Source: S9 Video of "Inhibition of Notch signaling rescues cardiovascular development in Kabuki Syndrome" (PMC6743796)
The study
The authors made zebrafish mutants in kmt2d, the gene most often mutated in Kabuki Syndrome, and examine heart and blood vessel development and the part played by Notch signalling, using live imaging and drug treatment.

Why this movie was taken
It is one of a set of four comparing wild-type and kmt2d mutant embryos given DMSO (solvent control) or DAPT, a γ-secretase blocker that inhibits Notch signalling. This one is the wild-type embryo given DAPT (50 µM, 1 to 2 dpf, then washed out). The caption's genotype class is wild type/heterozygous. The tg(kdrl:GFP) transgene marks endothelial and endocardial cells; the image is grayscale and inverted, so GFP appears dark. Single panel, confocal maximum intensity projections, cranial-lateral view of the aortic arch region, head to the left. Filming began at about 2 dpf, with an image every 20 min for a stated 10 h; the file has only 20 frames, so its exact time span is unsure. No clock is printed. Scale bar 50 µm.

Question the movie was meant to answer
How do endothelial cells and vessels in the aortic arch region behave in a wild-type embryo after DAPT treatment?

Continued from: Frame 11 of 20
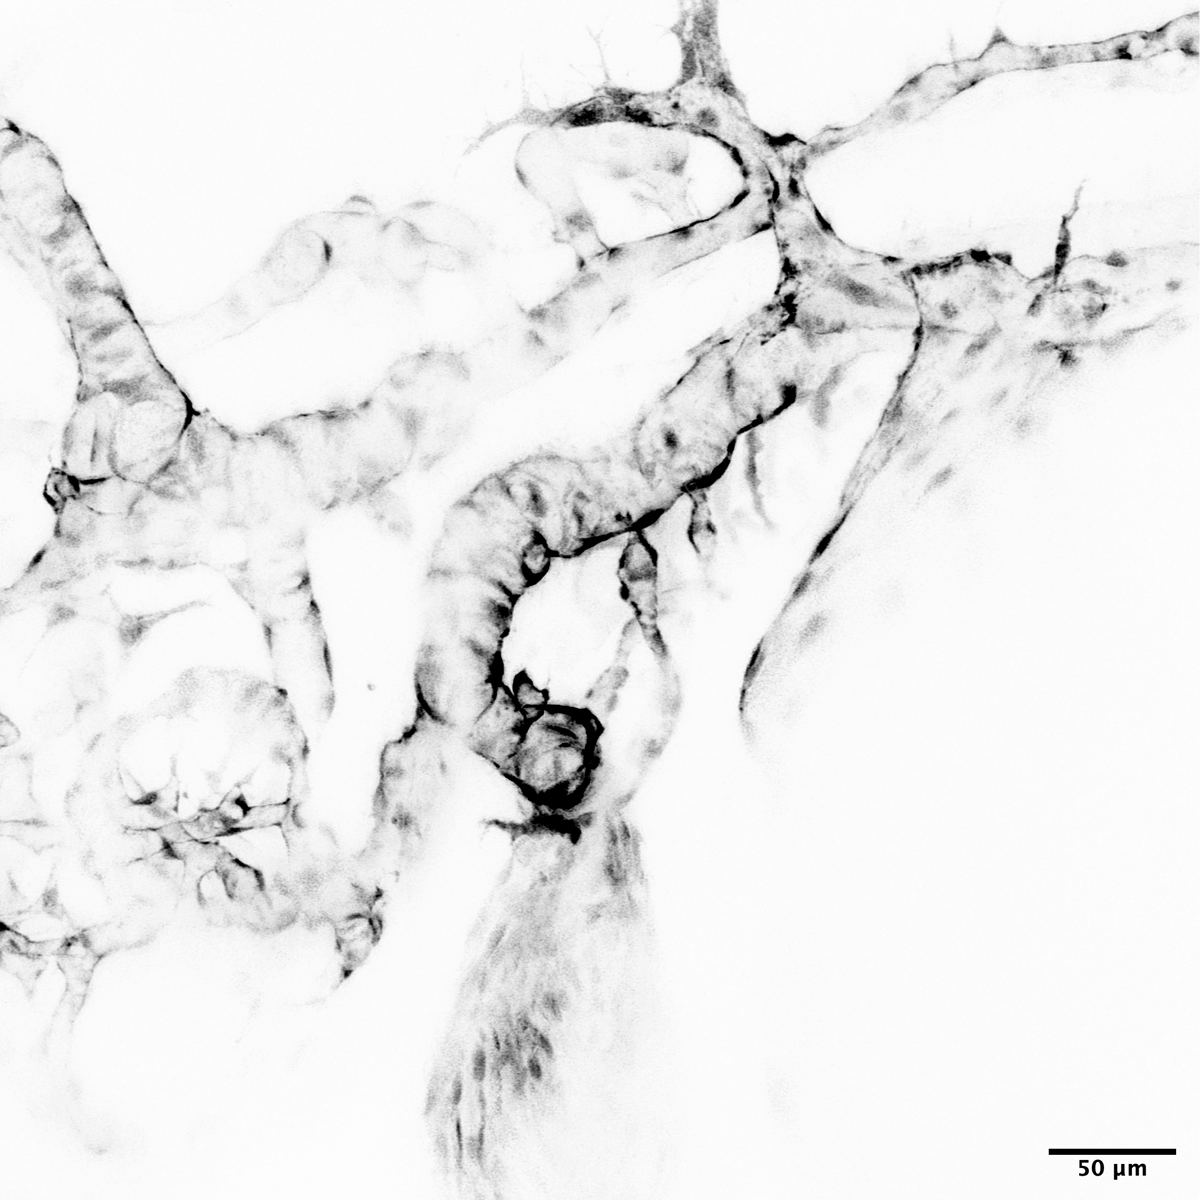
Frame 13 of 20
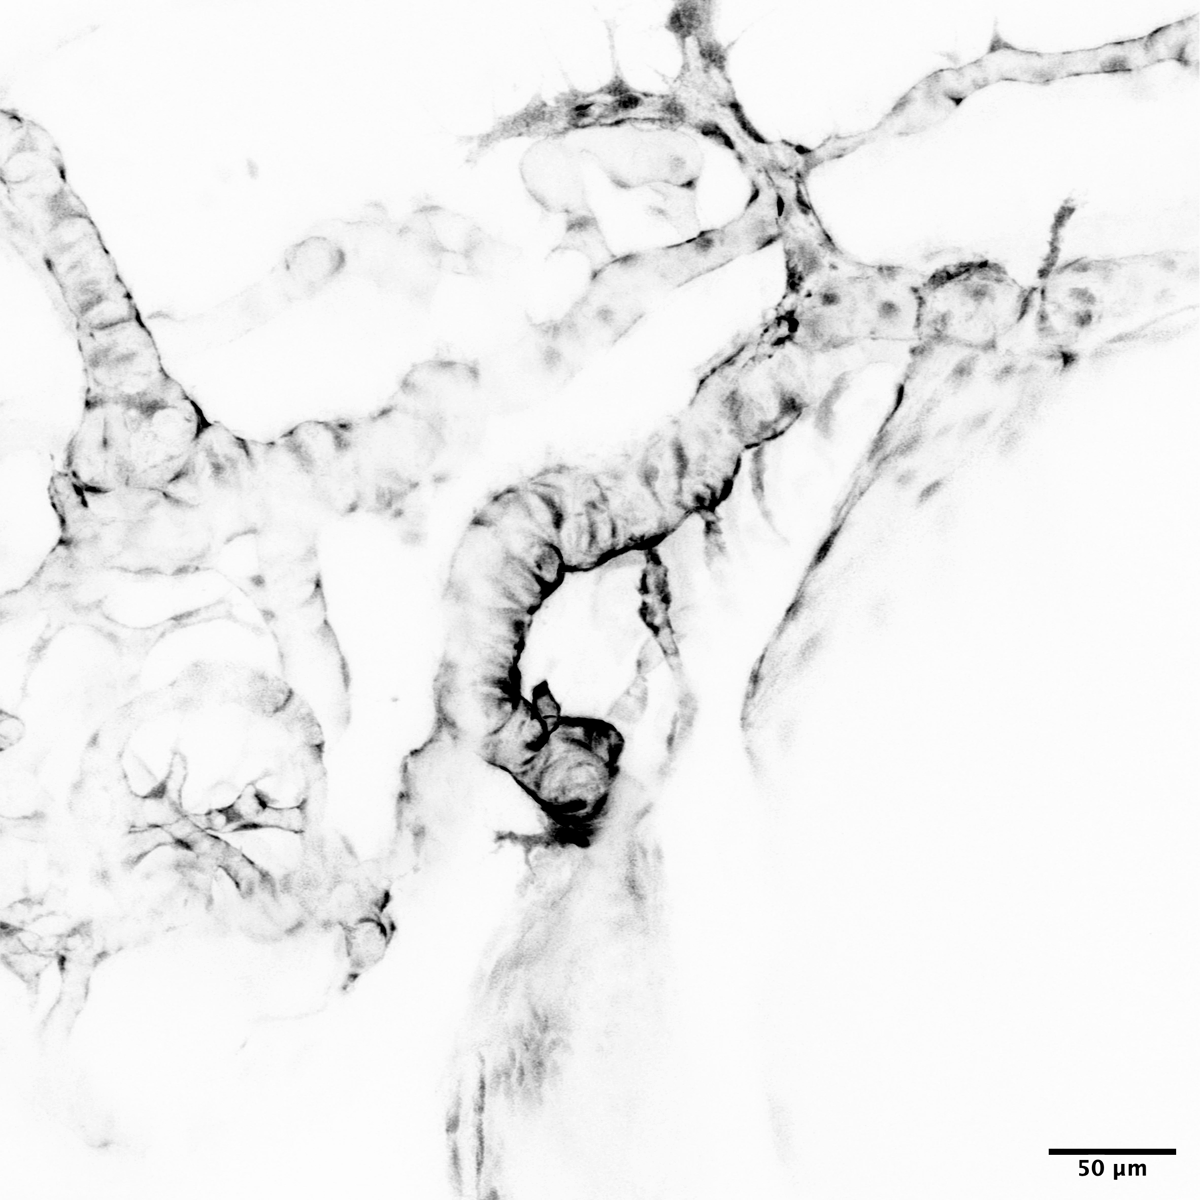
The longer branch beneath the curved artery probably opens further and then collapses. Its upper space swells into a smooth, pale oval at frame 12, then by frame 13 the endothelium has become a narrow, densely labelled, beaded cord with only tiny pale pockets. The lower tube narrows too, so the merged pockets had not made a stable channel. Fluid may have drained, or the cells may have contracted or rearranged. One collapsed frame does not mean the lumen is lost for good: in pruning zebrafish gut veins, lumen compartments were seen to deflate and inflate again before final collapse [PMC4401649]. Tissue movement could contribute, since the artery and ring again shift tailward, by about 7 µm. The shorter branch shrinks to a frayed stub, consistent with retraction, though regression is not established.

At the dorsal junction, the adjoining loop instead becomes more evenly outlined, with a clearer second limb toward the vessel below, supporting tube maturation there. The headward sprout thickens and keeps filopodia but barely lengthens, so its cells may be consolidating the stalk. The tailward sprout pulls in its fine tip at frame 12 and extends it again at frame 13, as probing tip cells do.

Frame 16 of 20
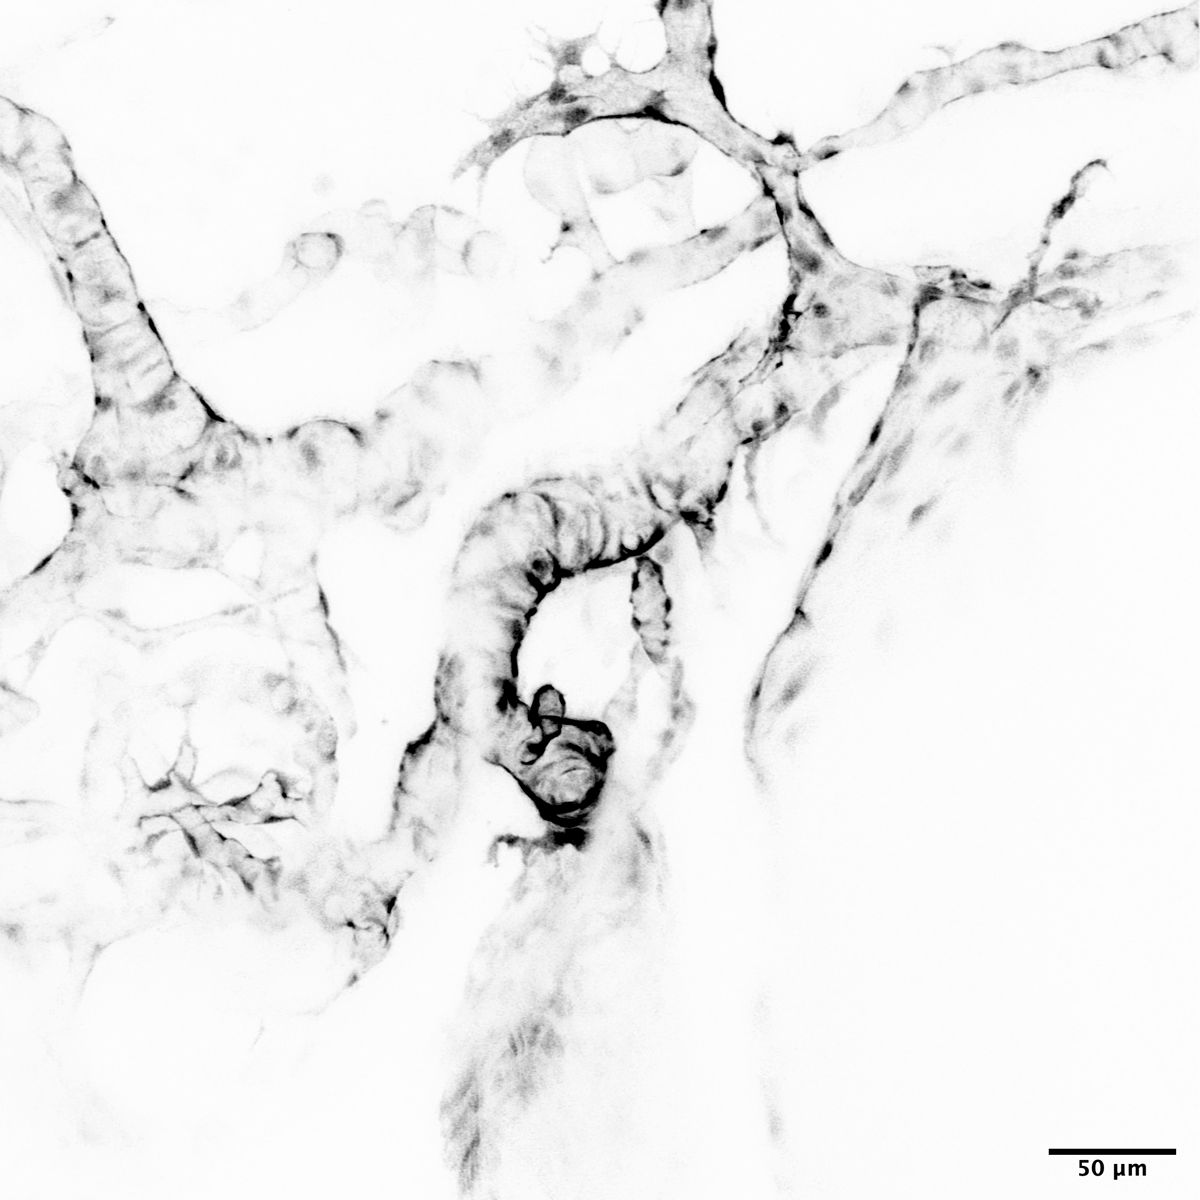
The longer branch beneath the curved artery is cycling between open and collapsed states. Its beaded cord regains pale compartments at frame 14, narrows to a dense cord at frame 15, then widens at frame 16 into a ladder of small spaces between labelled cross-walls. Its cells probably inflate and drain local lumens that lack a stable opening to flow, although sampling at different heartbeat phases could add to the swings.

At the dorsal junction, the headward sprout is probably becoming a tube: its dense cells give way to a broad, paler stalk with smooth margins, continuous with the leading sprout. Protrusions from its upper edge now enclose two rounded gaps, which suggests that neighbouring processes have met, though overlap in projection could mimic contact. Tailward, a beaded sprout lengthens by roughly 20 µm and bends at its tip, so exploratory growth persists beside maturation.

The pointed bud on the ventral ring becomes a rounded, pale-cored knob, probably a small inflating outgrowth.

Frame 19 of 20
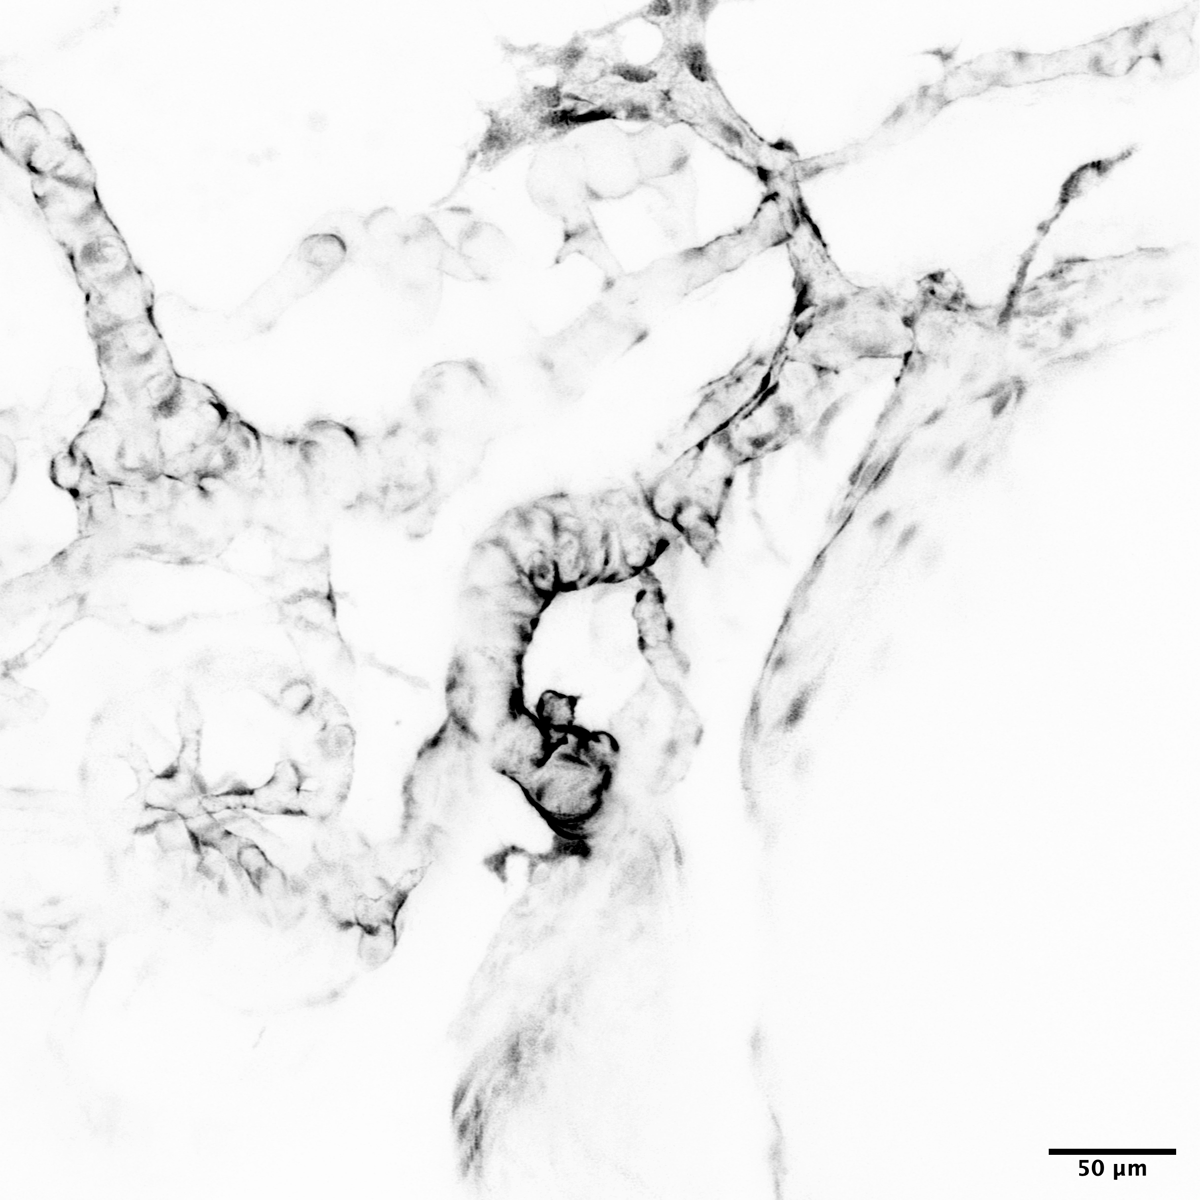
The longer branch beneath the curved artery keeps changing between narrow and open. Its ladder-like upper part narrows by frame 18, then regains two margins by frame 19 with fewer cross-walls, leading into a broader, pale lower segment beside the ring. Its top now abuts the artery, but neither an open joint nor flow is visible, and after the earlier collapses one open frame does not show a lasting tube.

Dorsal sprouting continues. The tailward sprout straightens its hooked tip and gains roughly 15 µm, with a dense cell body advancing behind it. The headward sprout broadens into a small plexus; one of its two gaps disappears, so those spaces were not both stable. A thin process from its tip approaches the vessel below, perhaps seeking a connection.

Between the junction and the curved artery, endothelial cells steadily draw out from a ragged cluster into long strands along the vessel, probably migrating or aligning with it. Beneath them the artery's lower wall is notched, and a compartment only about 15 µm deep lies between wall and strands, but the faint outer margins remain about 30 µm apart, so the strands probably cross or overlie the tube rather than mark a narrower one. The ring's knob turns angular and spiky, so protrusive cell behaviour now fits better than simple inflation.

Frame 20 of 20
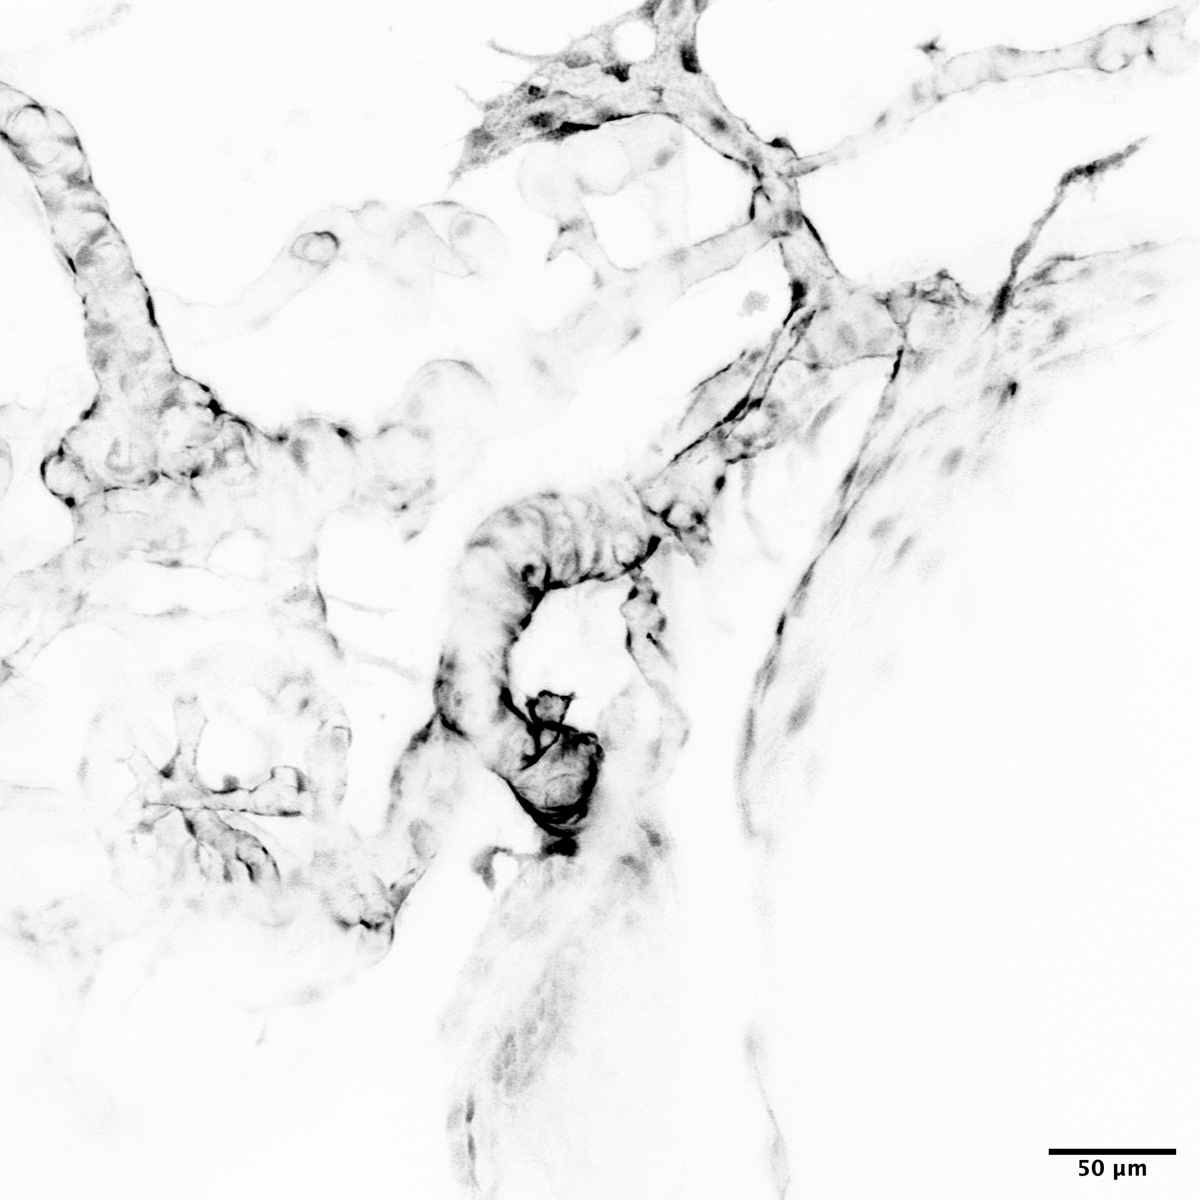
The longer branch beneath the curved artery still has no stable channel. Its upper part, two-walled at frame 19, is now an irregular, beaded chain of small pockets with a pinched neck at the artery and a short spur of labelled endothelium at its side. The lower part keeps two margins but narrows. This looks like another swing of the open-and-collapse cycle, probably because no steady flow props the lumen open.

At the headward sprout, the thin process that approached the vessel below has shortened to a small spike, probably withdrawing without connecting, while the broad front edges forward and a ragged protrusion above it draws out into a longer, smoother process. The tailward sprout's leading cell stretches along its tip, with short side protrusions, and the tip gains about another 7 µm, so it is extending at least as fast as before.

The movie ends with the layout of the large vessels intact and the tailward head vein still open, while the artery's dorsal segment is notched and crossed by strands and the rear arch branches remain thin or stubby. Tip cells are still exploring after DAPT washout. Whether this sprouting is excessive needs the DMSO control.

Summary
Endothelial cells in the aortic arch region line arteries that carry blood from the heart to the head and trunk. The layout of the wide tubes persists, while sprouts and thin connections at their edges remodel. At the stated 20 min interval the 20 frames span about 6 h 20 min; if they cover 10 h, the times stretch accordingly.

At the dorsal junction, probably part of the head veins, a tip-like sprout leads from the start and has left the field by 1 h 20 min (frame 5); a cell at its base probably divides just before frame 7. The dense strand running tailward opens into a two-walled tube between frames 7 and 8 (about 2 h 20 min) and stays open, the clearest lasting lumen event in the movie. A headward sprout forms by 3 h 20 min (frame 11) and broadens into a small plexus by the end. A tailward sprout is short at 1 h 20 min, long by frame 20, and still extending then.

Beneath the curved artery, where rear arch arteries are expected, a thin branch repeatedly gains and loses pale compartments and ends beaded. A shorter branch shrinks to a stub. The artery's dorsal segment becomes paler, notched and crossed by long strands.

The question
The movie partly answers it. After DAPT washout, endothelial cells in this wild-type/heterozygous embryo keep the main vessels in place, extend filopodia, form sprouts, open a vein and broaden a dorsal plexus (frames 1, 5, 8, 11, 16 and 20). The probable rear arch arteries do not become stable tubes: their compartments open and close (frames 4 to 20).

A companion movie from the same set, apparently the wild-type DMSO one (S7), looks different: a row of wide, two-walled rear arches is present from its first frame and stays. This suggests that the rear arches here are delayed or poorly formed. It is one embryo against one, the companion's treatment label could not be fully confirmed, and that embryo also has many open hindbrain vessels, so general delay is as possible as a specific Notch effect. This movie has no Notch reporter, pre-treatment frames or visible flow. Counting open arches, sprouts and filopodia in stage-matched embryos would be needed, and nothing here yet bears on kmt2d.

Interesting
1. The thin branch cycles between compartments and a dense cord, whereas the tailward vein opens once and stays open. The branch's lumens may inflate locally without a stable opening to flow; in pruning gut veins of zebrafish, compartments also deflate and inflate again before final collapse [PMC4401649]. I am moderately confident of the shape changes, less of the cause, since heartbeat phase could contribute. Heart-gated imaging with junction and membrane markers and a blood tracer, with and without stopping the heart, would test this.

2. Endothelial cells draw out into long strands along the curved artery's dorsal segment (frames 16 to 20). The segment's faint outer margins stay about 30 µm apart, so real narrowing is not shown; the cells may be migrating along the tube, dividing it, or forming a small vessel over it. Confidence is low to moderate, because signal fades and depth drift could hide part of the wall. Full z-stacks, angiography and nuclear tracking would decide.

3. The edge of the sheet tailward of the arches, probably common cardinal vein, becomes traceable farther ventrally through the movie, and a detached stretch of edge appears still farther ventrally from about frame 16. Its cells may be migrating ventrally. Confidence is low, because the whole field also drifts ventrally by about 23 µm and a change in imaging plane is possible. Photoconverting cells at the edge would test it.

